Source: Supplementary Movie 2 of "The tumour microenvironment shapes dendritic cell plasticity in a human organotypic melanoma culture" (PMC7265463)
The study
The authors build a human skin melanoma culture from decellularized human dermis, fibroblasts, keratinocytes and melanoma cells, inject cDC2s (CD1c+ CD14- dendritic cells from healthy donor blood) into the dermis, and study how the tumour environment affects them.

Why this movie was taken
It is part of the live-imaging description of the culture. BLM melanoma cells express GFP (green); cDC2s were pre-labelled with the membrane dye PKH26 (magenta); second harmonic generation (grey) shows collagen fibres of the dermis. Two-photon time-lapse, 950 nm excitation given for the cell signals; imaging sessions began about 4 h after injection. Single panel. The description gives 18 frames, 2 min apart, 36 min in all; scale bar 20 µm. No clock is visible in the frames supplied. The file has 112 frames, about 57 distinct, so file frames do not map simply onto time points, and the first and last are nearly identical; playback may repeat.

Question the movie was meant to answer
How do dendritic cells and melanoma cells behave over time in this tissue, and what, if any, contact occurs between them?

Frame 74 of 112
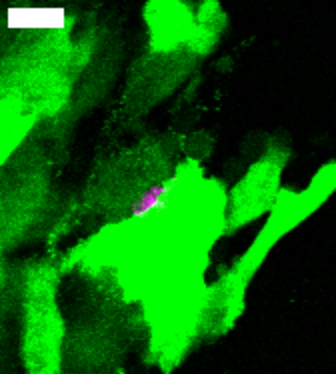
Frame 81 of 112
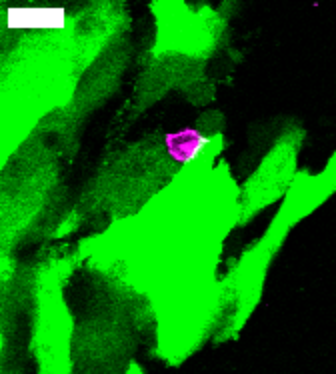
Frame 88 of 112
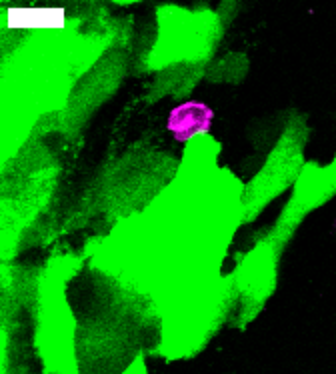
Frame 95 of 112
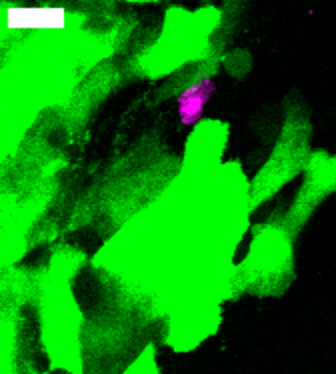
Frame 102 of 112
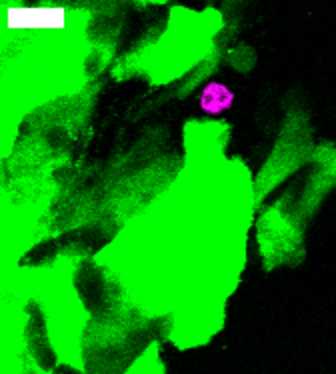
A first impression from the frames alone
The melanoma process lengthens in the direction the cDC2 takes and keeps finding it again. Seen: the nest's tip changes from a wedge to a blunt process and advances by very roughly 15-20 µm. For most of this time the cDC2 sits on or within a few µm of its end. After the gap of frames 98-104, a knob of the process and the cDC2 meet again. The rest of the nest outline moves less. Inference: the melanoma cell may be the active partner, protruding along a path the dendritic cell opened, following a cDC2-derived cue, or being drawn out by a membrane tether. The usual picture is of a dendritic cell probing a passive target. A shared collagen channel guiding both cells, or a slanted process entering the plane, would look similar.

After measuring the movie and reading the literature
Tumour tip lengthens; link to dendritic cell unproven
A melanoma tip appears to lengthen by about 15 micrometres beside a dendritic cell, but the two cells' step-by-step movements are not linked, the imaged depth may be changing, and a tip with no dendritic cell in view beside it does the same in another movie.

A dendritic cell that leads a melanoma process outward would make the tumour cell an active partner in their contact. In this one pair that is not shown. The deciding tests, raw z-stacks and repeat pairs, cannot be run on the supplied files.

The file holds 56 time points shown twice, with and without collagen. Matching Fig. 3e gives about 2 min per step, or some 110 min. Having both versions lets collagen be separated as a depth marker.

Seen: the nest's tip changes from wedge to blunt process and advances 17 µm between file frames 74 and 111. Similar-brightness frames confirm 17-19 µm over the whole period and 5.4 µm from t33 to t53. Growth is nearly over by file frame 94. The dendritic cell is within 3 µm in 38 of 38 frames, parts slightly in frames 94-104, and touches again once.

Coupling: tip and dendritic cell both rise, so their levels correlate at 0.91, but tip and collagen ratio give 0.88. Their steps do not correlate: best value 0.23 over nine lags, p=0.59. A positive control finds injected coupling at gain 0.3 in 89% of trials but at 0.2 in only 45%, so weak or slow following remains possible. The tip grows while the dendritic cell sits on its flank, and no tether is visible.

Comparison: 1 tip in 1 other movie extends about 22 µm with the nearest in-plane dendritic cell more than 60 µm away. Collagen also appears in that movie meanwhile, so it shares the depth doubt. Fig. 3d shows protruding BLM cells with no dendritic cell shown.

Depth: collagen beside the tip overtakes another patch, which uniform display change cannot do, so the plane probably moved. Against its being the whole story, the tip gains 8.0 µm while the collagen ratio rises 0.09, only 2.9 µm while it rises 0.44, and 5.1 µm while it is flat; steps correlate at -0.37. I therefore lowered this explanation.

My reading is ordinary melanoma protrusion, about 45%, with plane change close behind at 40%, and dendritic-cell guidance at 10%. The split is inferred; the cause is untested. The short knob at frames 106-108, formed as the dendritic cell moved back, is the one detail that could favour guidance, but it is a single event and could be label overlap.

The source paper reports protrusion and contact separately and plots contact frequency, not process length. Macrophage-induced invadopodia and macrophage-drawn airinemes are related but different structures.

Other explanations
1. Plane change is the main cause (about 40%). For: the collagen reversal above; tip level correlates with SHG ratio, r=0.88 (two trends). Against, from a test run after the first draft: timing does not fit. The tip gains 8.0 µm while the ratio rises 0.09 (t18-24), 2.9 µm while it rises 0.44 (t24-33), 5.1 µm while it falls 0.05 (t33-38), and stalls while it rises 0.22 (t38-48); step correlation is -0.37. The ratio starts near the display floor, so it is a poor linear depth scale. The nest body shows no matching upward shift (t20-33: -1.5 µm, tip 8.4).

2. cDC2 leads, cues or tethers the process (about 10%). For: proximity in 38 of 38 frames; tip and cDC2 levels correlate at r=0.91 (t18-55) and 0.53 (t33-54), but any two rising series would; knob at 1 re-contact. Against: best step correlation over 9 lags is 0.23, p=0.59. Positive control: injected lag-1 coupling is detected in 89% of trials at gain 0.3 and 45% at 0.2, so weaker or slow following is not excluded. The tip advances (t34-36) while the cDC2 sits on its flank and stalls during the gap; no tether is visible.

3. Shared collagen gap guiding both (about 5% as main cause). For: process lies between collagen bundles. Against: that collagen comes into view during the move.

Excluded as sole cause: saturation; in-plane drift, about 5 px downward, opposite to the tip.

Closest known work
PMC7265463 (opened) is nearest: same movie; reports melanoma protrusion and cDC2 contact separately. Left as new: only a possible coupling of the two, which is not shown.
PMC5129016 (opened, passages): macrophage contact induces Notch1/MenaINV invadopodia in breast tumour cells. Same: phagocyte contact inducing tumour-cell protrusion. Different: cell types, structure, and tested mechanism.
PMC7479939 (opened, passages): zebrafish macrophages drag pigment-cell membrane into airinemes under 1 µm wide. Same: tether idea. Different: here 12-17 µm wide, no filament seen.
PMC7360550 (listing only, not opened): macrophage polarization and cancer-cell microtubule orientation.
No dendritic cell leading a melanoma process was found in my searches, which cover titles and abstracts only.

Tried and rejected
My first draft called this mainly a focal-plane artefact at 60%; interval timing and a step correlation of -0.37 went against it, so it is now 40%. Brightening as sole cause rejected. Lateral drift as sole cause rejected. Level correlation with the cDC2 (0.91) not accepted as coupling because tip and collagen ratio give 0.88. First Movie 3 magenta distances were dominated by isolated pixels and replaced by objects over 40 px. Upper-cluster values at t52-55 come from merging and were not used. Tip at t56 is a threshold failure. Pre-contact speed dropped: fragments present by about t11.

